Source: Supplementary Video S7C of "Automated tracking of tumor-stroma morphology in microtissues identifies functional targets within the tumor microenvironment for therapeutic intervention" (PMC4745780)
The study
The authors grow human prostate cancer cells together with cancer-associated fibroblasts (CAFs) in extracellular matrix, film these 3D co-cultures live, and use automated image analysis to measure fibroblast growth, movement and branching with and without small-molecule inhibitors.

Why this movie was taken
It belongs to a set comparing a DMSO control with four inhibitors, each at 3 µM. From the file order this is probably PI-103 (inhibitor of DNA-PK, PI3-kinase and mTOR), but no label confirms it. GFP-expressing PF179T CAFs (green) are co-cultured with LNCaP tumor cells, which are not visible here, in a Matrigel/collagen mixture. Left panel: green fluorescence. Right panel: the segmentation, with areas detected as fibroblasts in white on black. Imaging was by Incucyte FLR. In these experiments compounds were added after 4 days of a 14-day culture; the methods give one image per hour, but neither the exact interval nor when this movie starts relative to compound addition is stated for this file. No clock or scale bar is visible.

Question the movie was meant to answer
How do the number, shape and movement of the fibroblasts change over time in a culture given this inhibitor, if at all?

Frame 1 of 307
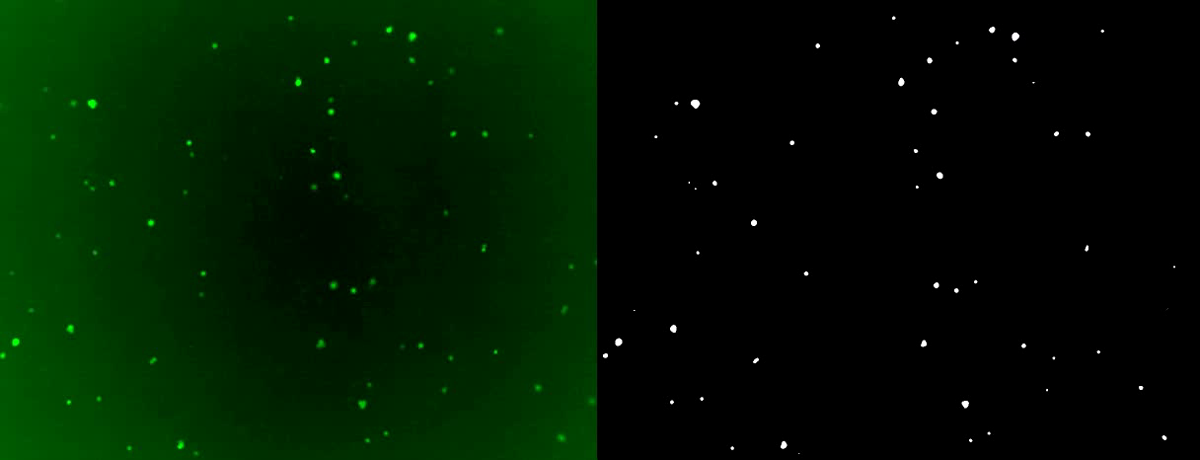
Cancer-associated fibroblasts sit singly in a Matrigel/collagen gel alongside LNCaP tumor cells, which carry no visible label here, so GFP reports only the fibroblasts. In other 3D cultures, fibroblasts grip collagen through integrins, push out actin-rich protrusions and pull with actomyosin, becoming spindle-shaped or branched as they migrate, remodel matrix and contact tumor cells. PI3-kinase and mTOR signaling supports their growth, protein synthesis and motility, so if the inhibitor is PI-103, as the file order suggests, the film asks how much of that program survives without it.

At this moment the fibroblasts are rounded and dispersed: a few dozen compact spots, with no resolvable processes even in the close-up and no connecting network. They have probably been embedded only recently and have not yet spread; if frames are hourly, 307 of them span almost 13 days, which would fit a start near seeding, before compound. A start after dosing, with spreading already blocked, cannot be excluded from one frame. The few larger, brighter spots may be small clusters or strong GFP expressers. Dim spots are probably cells at other depths or with little GFP, and the segmentation misses many of them, so its count underestimates the population.

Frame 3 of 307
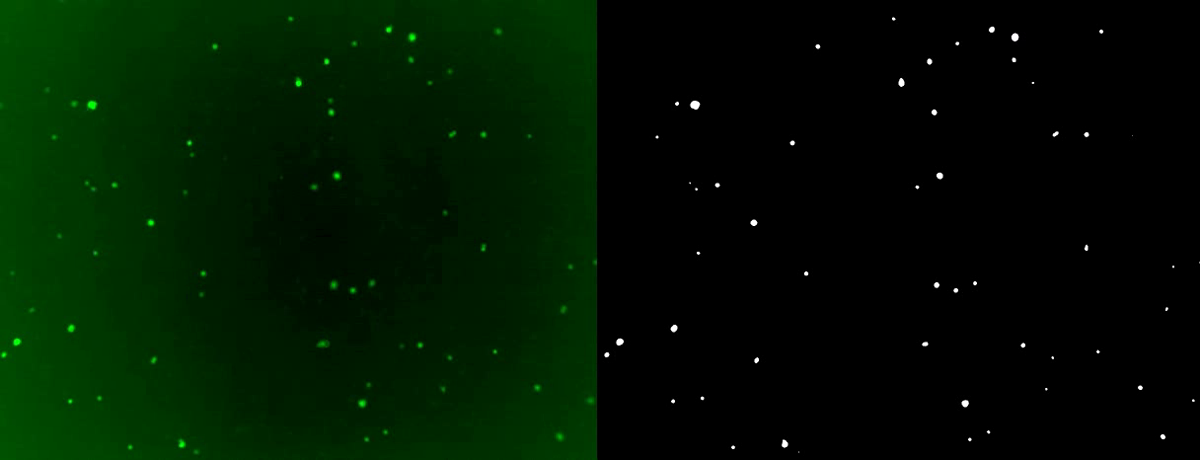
The fibroblasts are still in a pre-spreading state: nearly all stay rounded in place, with no resolvable long processes and no network. A few are changing shape. One right of centre goes from round to short and oblong, another in the lower middle widens sideways, and a lobed group below it compacts into a smoother ball. These could be early actin-driven polarization and cell-cell cohesion, or just rotation and blur at this resolution.

Two fibroblasts near the centre lose their signal, a dim one first and then a clearly visible one. They may have lysed and released their GFP, or moved out of the focal plane; neither can be blamed on the inhibitor without knowing when it was added.

Outer cells on opposite sides also shift very slightly inward together, suggesting that the gel is settling or contracting and carrying them, rather than each migrating. Settling seems likelier while the cells are this round. This modestly supports recent embedding, although blocked spreading remains possible.

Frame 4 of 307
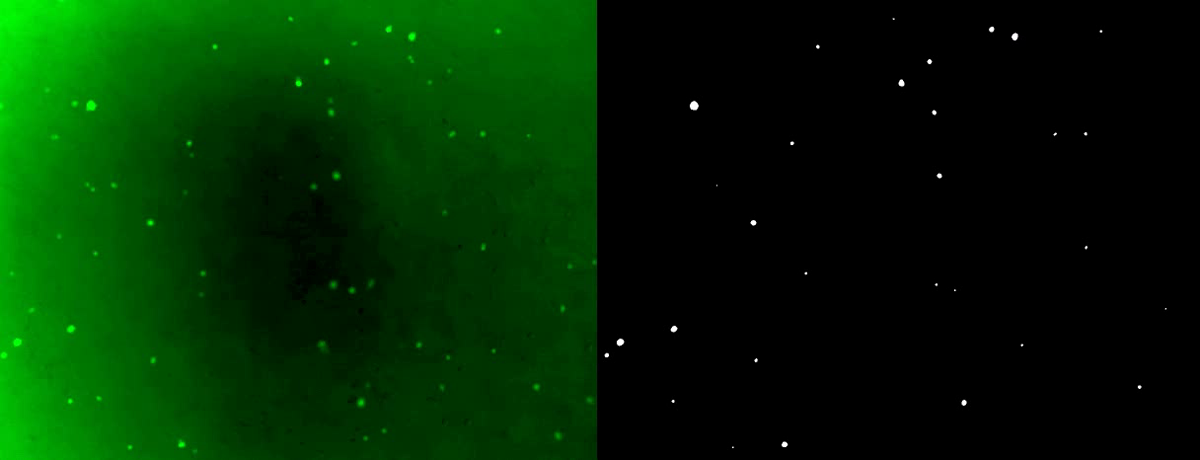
The fibroblasts remain a sparse, mostly rounded population that is neither migrating nor networking, but the culture has probably just been handled, for example by adding or warming medium. Background fluorescence nearly doubles in one frame, and cultures in the other arms of the set, including the presumed DMSO control, brighten at about the same time, so this is shared handling rather than GFP leaking from lysed cells or a drug effect. It also fits a recently set up culture.

Nearly every cell keeps its position in the gel, so the sharp fall in segmented objects is not a wave of death: most of the dropped fibroblasts still show GFP, and the detector loses them against the brighter, uneven background. Small dark specks now stand out in it, possibly unlabelled LNCaP cells that exclude the fluorescence.

A few fibroblasts change outline in place. One on the left, near the large bright cell, goes from round to a short two-lobed form; the wide cell below centre becomes bent, with a stubby extension to one side. These could be first protrusions as actin pushes into collagen, and the two-lobed form could also be a division or two overlapping cells. Nothing here yet reveals an inhibitor effect.

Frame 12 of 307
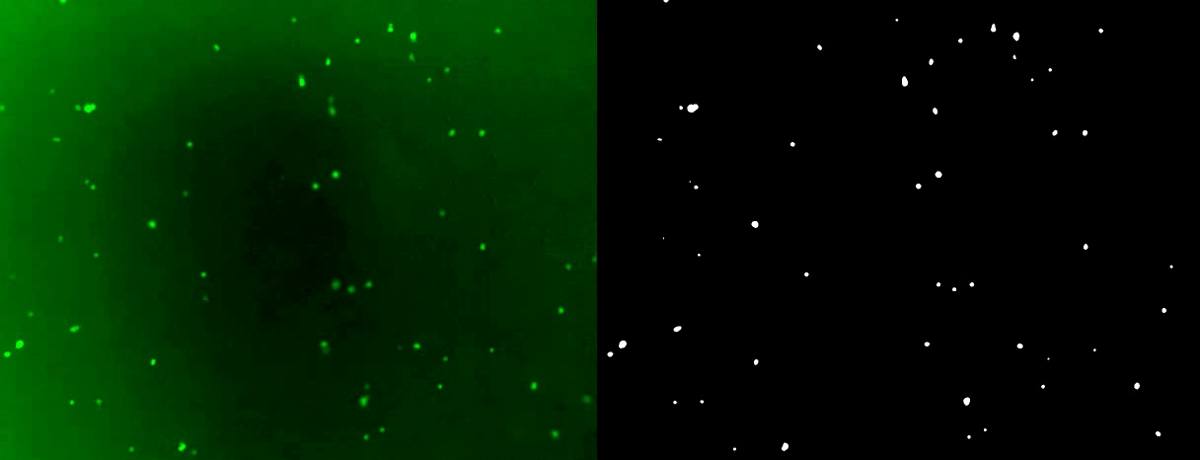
The fibroblasts begin to lose their roundness while staying where they are, probably as they grip the matrix and polarize. The large bright body at upper left stretches by about frame 8 and is two-lobed by frame 11. That could be a clump loosening, a division, or one cell spreading. A fibroblast at lower left and another at upper centre also become oblong and stay so, making rotation or blur less likely. No long processes or network have formed.

One fibroblast left of centre swells into a pale, diffuse disc at frame 7 and is gone by the next frame shown. This sequence fits membrane rupture with GFP escaping, though a cell drifting out of focus could look similar. It is a single event and says nothing about the inhibitor.

Segmented objects rebound as the background fades, without matching new cells, supporting detection failure rather than death earlier. Cells on opposite sides keep edging inward, consistent with gel settling or contraction.

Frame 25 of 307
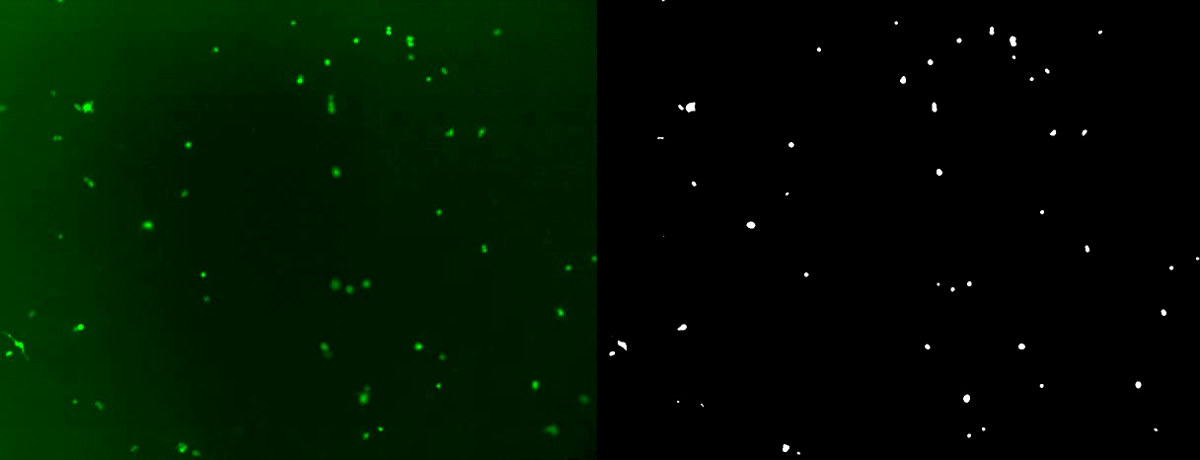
The fibroblasts are moving from polarization into true spreading, though only a few have started. At far lower left, one puts out thin branched processes by frame 25, the first resolvable arms here, probably actin-driven protrusions anchoring to collagen. The large bright body at upper left becomes angular, a neighbouring pair draws into one oblique streak, which may be contact or overlap, and a round cell left of centre elongates by frame 21. This argues against a complete block of spreading and fits recent embedding, but compound timing remains unknown. The segmentation misses the fine arms, so it underestimates branching.

My earlier reading of stable elongation in the upper-centre fibroblast was too strong: it extends sideways at frame 19, then becomes compact again, so protrusion is still exploratory.

Meanwhile, at least four small fibroblasts disappear from view at separate times. Death is plausible given the missing traces of departure, but drift out of focus or, for one beside a close neighbour, merging could also explain it. Most survivors barely migrate.

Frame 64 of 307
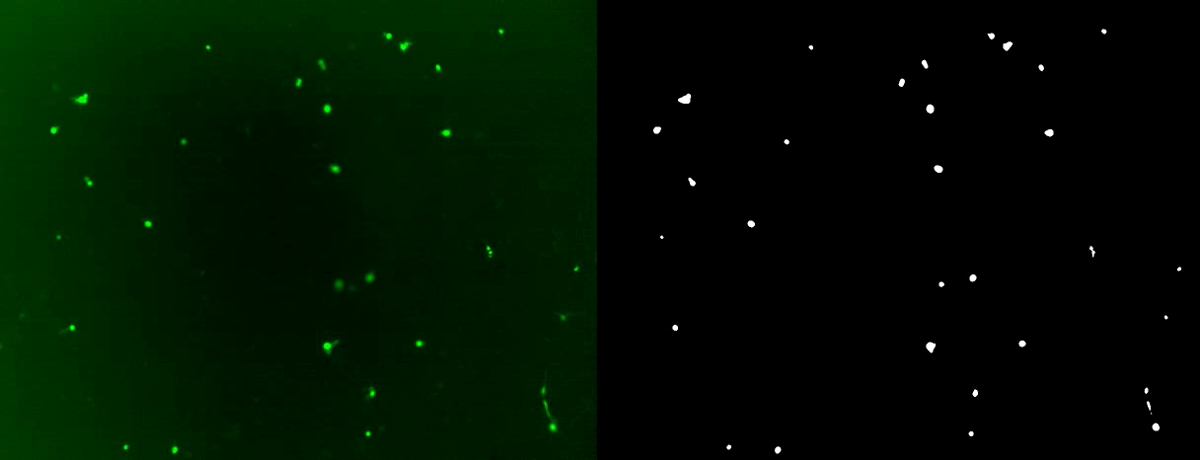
The fibroblast population is thinning while a minority of survivors spread. GFP-positive cells fall from about 54 to just over 30, so the culture now holds roughly half its starting number, and here the fluorescence itself goes, so this is not mainly detection failure. Several round cells vanish in place between neighbouring views. One of the close pair at right dims over many frames first, as expected of a failing cell or slow drift out of focus. Isolated fibroblasts probably die when they fail to engage the matrix, but if filming began at seeding with hourly frames, these losses precede compound; the presumed DMSO culture thins over the same frames too.

The branched fibroblast at the far left stretches into a spindle and leaves the field by frame 64, so part of the loss is migration. At lower right, another elongates by frame 51 and by frame 64 a thin process runs to a separate round neighbour, with contact likely but not proven. The cell left of the lower centre brightens and extends a short arm, and one on the right becomes thin and beaded, perhaps a protrusion or fragmentation. Most others stay compact, and no network forms.

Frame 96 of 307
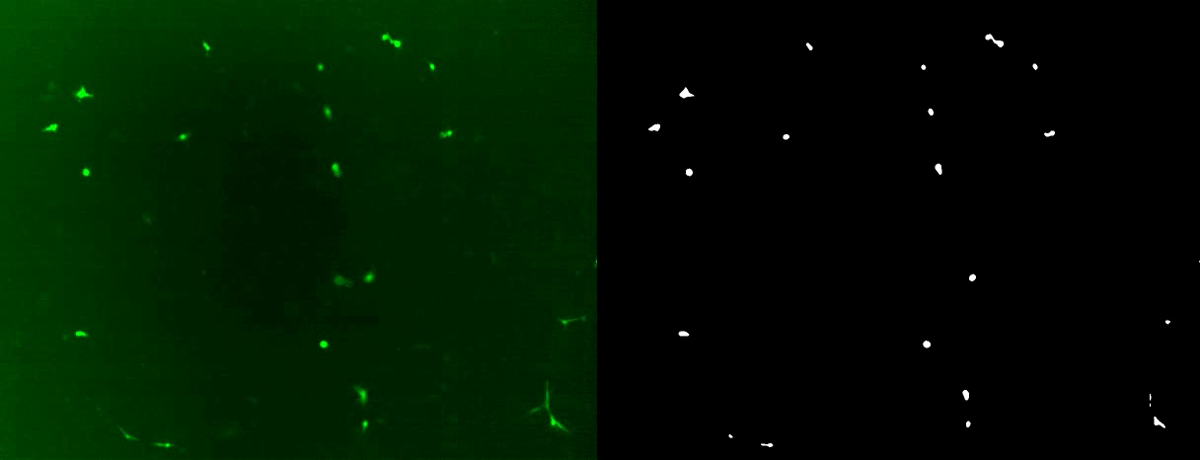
The fibroblasts are dividing into two fates: more survivors now spread, while compact ones keep disappearing. At lower right, a forked, three-armed form appears by about frame 76 and persists. It is probably two fibroblasts in contact: the upper one, round until about frame 48, grew a process down to a round neighbour that had been separate all along, then added an upward and a side arm, while the neighbour's body now ends the lower arm. Both bottom-left fibroblasts draw out into thin spindles, the one above them on the left elongates by frame 91, and the upper-left body grows pointed corners. Actin protrusion and adhesion to collagen probably drive this. The pair at top, right of centre, becomes joined by a bridge, probably through contact. Spreading is reversible: the cell left of the lower centre withdraws its arm and rounds up.

About six fibroblasts vanish. One left of centre collapses by frame 69 to a faint remnant that stays in place, favouring death with GFP loss, although a focus change could mimic it. The beaded cell is gone by frame 75, supporting fragmentation.

If filming began at seeding with hourly frames, compound arrives about now, making these losses untreated baseline.

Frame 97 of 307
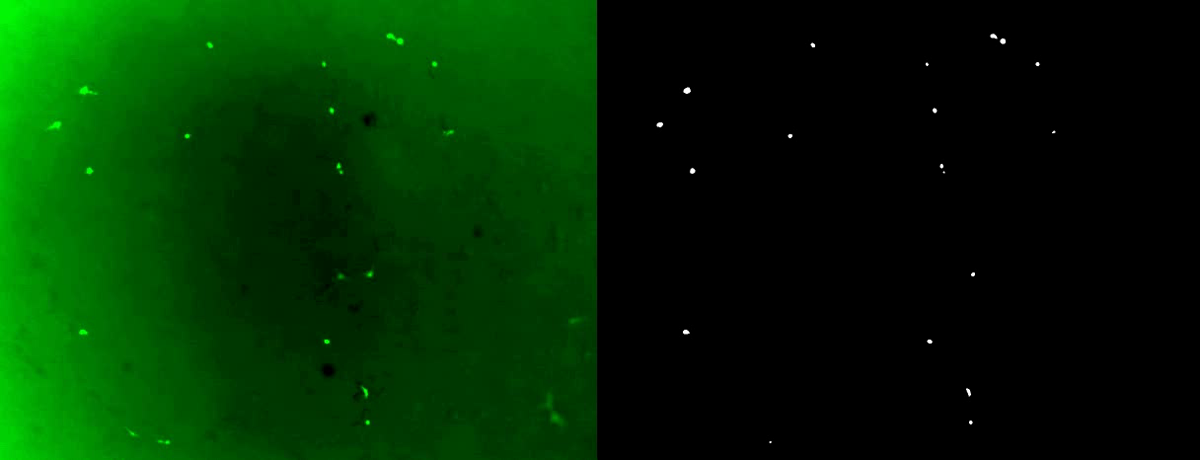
The culture has probably just been handled, very plausibly to add compound with fresh medium, and the fibroblasts have not yet responded in any way I can resolve. Nearly all survivors persist but shift together by the same tiny amount, as if the plate had been removed and replaced, while background fluorescence nearly doubles within one frame. With hourly images from seeding, this is day 4, when compound was due; that strengthens the earlier timeline and would make the preceding losses untreated baseline. The presumed DMSO culture brightens as strongly in the same frame, so fresh medium explains the glow better than a fluorescent compound; mass GFP leakage is unlikely because the cells remain.

Round dark bodies now stand out against it, mostly where no fibroblast was glowing. They are possibly unlabelled LNCaP cells or clusters excluding the fluorescence, though bubbles or debris are alternatives.

Several fibroblasts look smaller and rounder, and the forked form's arms fade, but the higher background and a probable focus change hide thin processes, so retraction cannot be claimed. The upper-left cell clearly keeps its side arm, and the elongated cell below it keeps its shape. The smaller segmented areas are largely a detection effect.

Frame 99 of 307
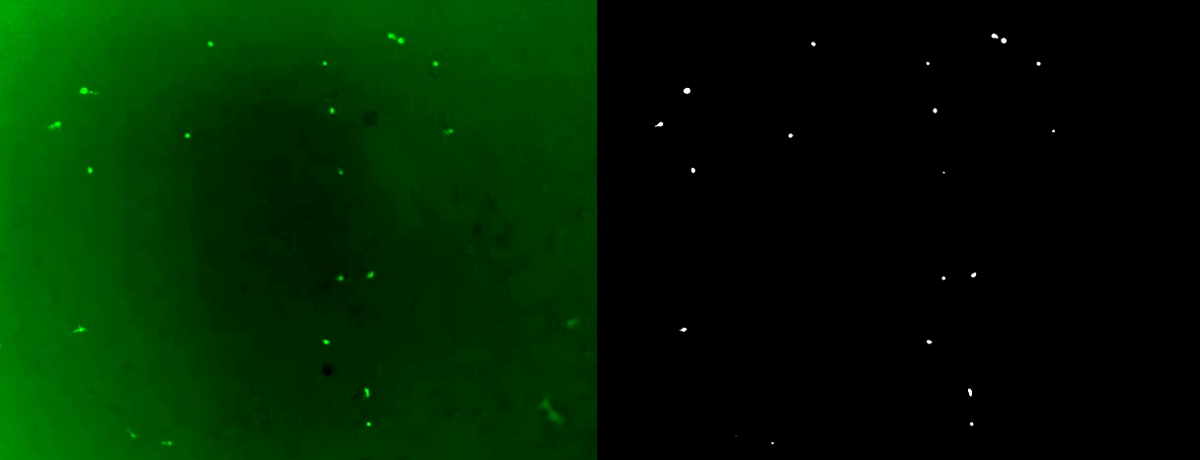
The fibroblasts come through the probable handling with their spread shapes largely intact, so no inhibitor response can be read yet. The forked cell at lower right settles the doubt about its arms: they appear sharply at frame 98 and blur again at frame 99, while cells near the centre do the opposite. Its arms therefore faded because of focus, not retraction. The upper-left cell keeps its beaded side arm, and the lower-left fibroblast ends with a thin process, which may be new actin-driven protrusion or just sharper focus.

One probable loss stands out. Of the close central pair, the brighter upper cell blurs with its partner, then is missing when nearby cells sharpen, leaving only the small lower one. Death with GFP loss is plausible, but merging or movement out of focus remains possible, and one cell cannot implicate a drug.

Background fluorescence is already falling while most fibroblasts persist, further arguing against mass leakage. The dark bodies fade with it; their sharp rims at frame 98 do not identify them as LNCaP clusters.

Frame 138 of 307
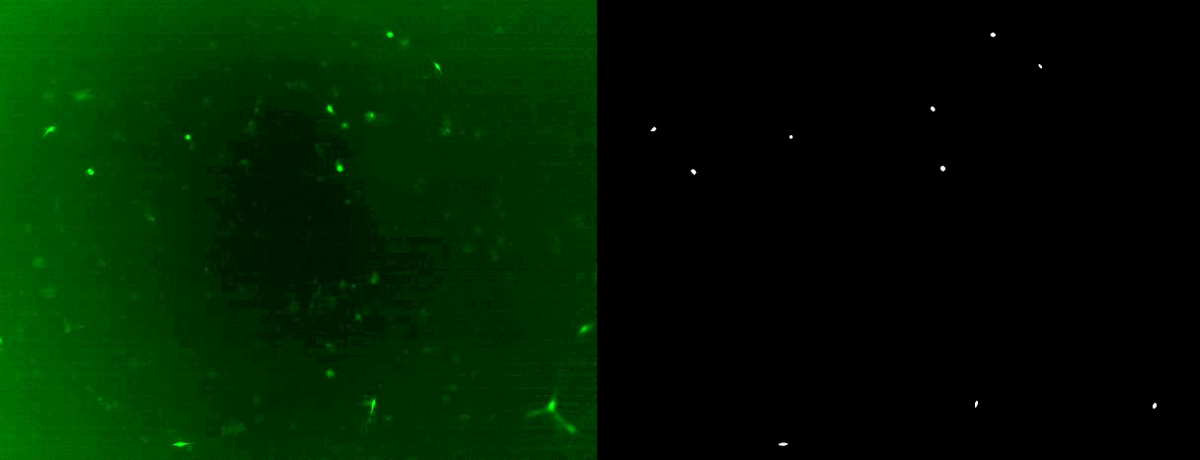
The fibroblasts keep sorting into two fates: about ten more bright cells disappear or fade, while several survivors spread further. The losses start early. The lower-left spread cell and a compact lower-central cell are gone by frame 105, and the large upper-left body becomes a pale, diffuse remnant by frame 112. Because its close neighbours stay sharp, membrane failure with GFP loss is more likely than defocus, though depth could still contribute. One partner of the bridged pair at the top also dims.

Meanwhile, the forked form at lower right shows bright, distinct arms from frame 119. The lower-centre fibroblast sends out several arms between frames 112 and 119 and is a spindle by frame 138, and a bottom cell also elongates, so cytoskeletal remodelling continues after the probable dosing.

Reduced PI3-kinase/mTOR survival signalling could add to the losses, but death predated handling. Over the same frames the presumed DMSO culture expands its fibroblast network, which makes a treatment contribution more plausible.

A second kind of body appears. Two compact bodies, at upper centre and lower centre, were dark against the fresh medium with no GFP before it, and between frames 105 and 119 they brighten in place. They are therefore not recovering or dividing fibroblasts; LNCaP cells or debris taking up a fluorescent component fit better. Other faint bodies sit where fibroblasts died and are probably remnants.

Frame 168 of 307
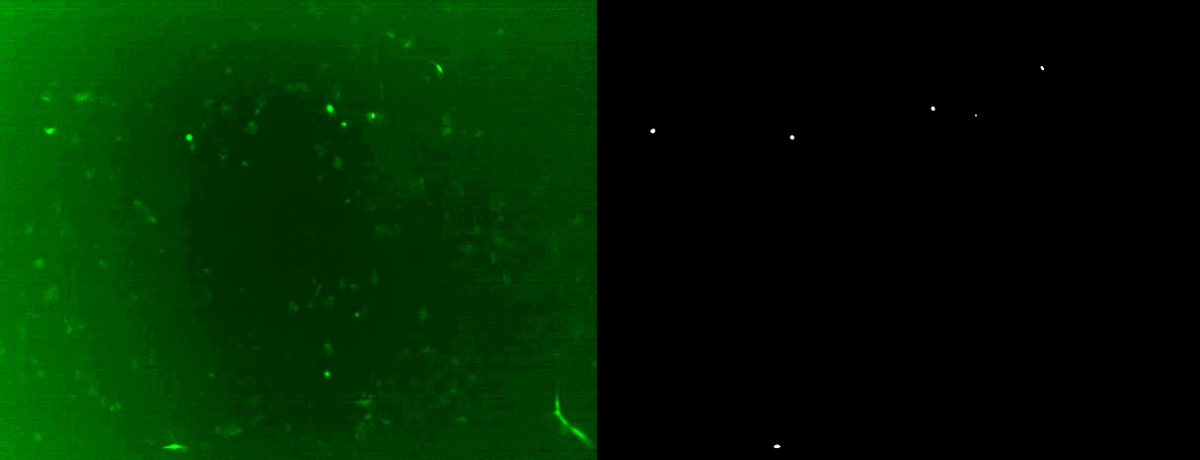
The fibroblasts continue to thin out, and spreading no longer looks protective. About six of some fifteen distinct bright cells or bodies disappear. The bright central one becomes a pale, diffuse remnant in place by frame 143 while its neighbours stay sharp, favouring death with GFP loss. The lower-centre spindle shortens into a rod by frame 148 and is gone by frame 158, as if it lost adhesion before dying, and faint granules stay where it lay; this supports reading some of the faint bodies as fibroblast remnants. The two at the side edges may instead have left the field.

The forked pair at lower right survives. Its left arm shortens over about frames 149–153 and stays out of view, leaving the upward arm and the lower cell in one long curve. Retraction of one protrusion would do this, but so would a tilt of that arm out of the focal plane. The segmentation misses it at the end. The upper-left cell, by contrast, draws in its arm.

If frames are hourly from seeding, this is days 2–3 of treatment. Weakened PI3-kinase/mTOR survival signalling could contribute, but losses also occurred beforehand, and these survivors keep their processes.

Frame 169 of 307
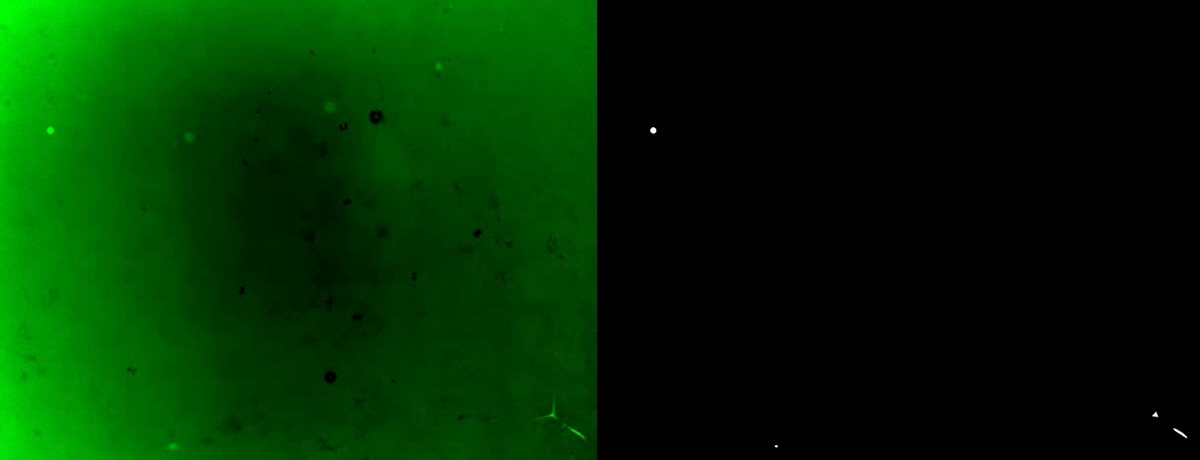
The culture has probably been fed or re-dosed again, and the fibroblasts' true response is masked. Background fluorescence jumps in one frame, 72 frames after the last jump, and it does so in the presumed DMSO culture too. With hourly images from seeding, that puts this at about day 7, which fits a scheduled medium change, though only by inference.

Mass fibroblast death is not a safe reading of the lost signal. Several survivors become pale discs in place, as defocus would produce, and the upper-left cell and the bottom spindle look rounder, so rounding cannot be separated from blur. The compact bodies that glowed near the top centre and lower centre turn dark in place, as they were at the last medium change, and the two largest have not grown since. They exclude fresh medium and are not GFP-rich fibroblasts; poorly growing LNCaP cells or debris are likelier.

The lower-right fibroblast shows its left arm again within a single frame, so its absence was probably focus rather than retraction. A gap now separates the branched cell from the rod below, supporting two fibroblasts in contact.

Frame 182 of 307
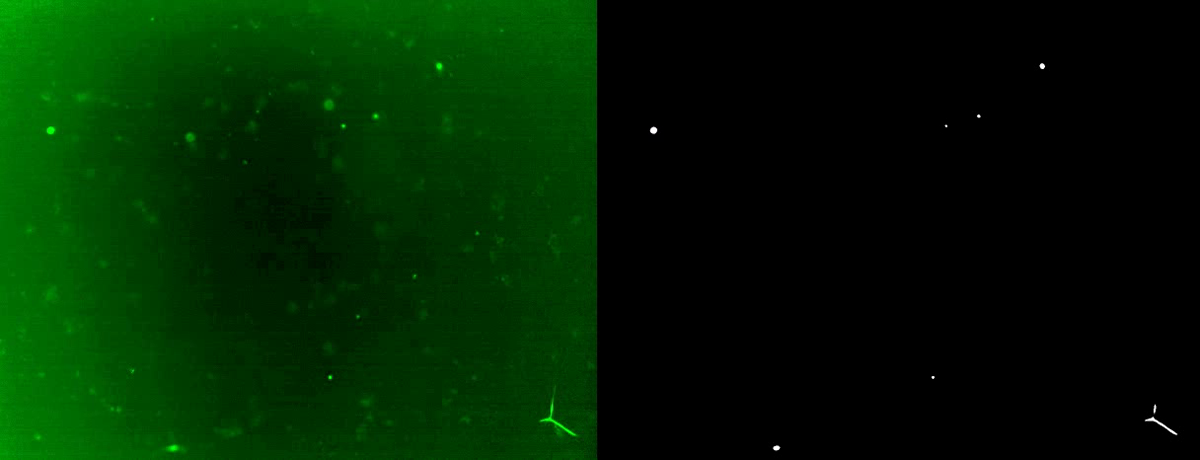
The fibroblasts come through this probable feeding or re-dosing without an evident new wave of loss, and the forked pair at lower right holds together. The gap between the branched cell and the lower rod closes by about frames 173–175 as the medium's glow fades, and the two are continuous at frame 182. Two fibroblasts meeting again would look like this, but a thin joining process hidden by the glow would too. The upward and left arms also become easier to see over the first few frames and then hold their length, so real growth is uncertain. Either way, the cells keep adhesions and long processes, so any inhibitor present has not collapsed them.

Two pale discs near the top sharpen at frames 173–175 and then blur again, confirming defocus; the bottom cell remains elongated when sharp, so its apparent rounding was not a response.

As the medium's glow fades, several dark bodies turn bright in place. They probably hold autofluorescence or retain a fluorescent medium component, as LNCaP cells or debris might. The segmentation now counts some as fibroblasts, so its rebound is not proliferation.

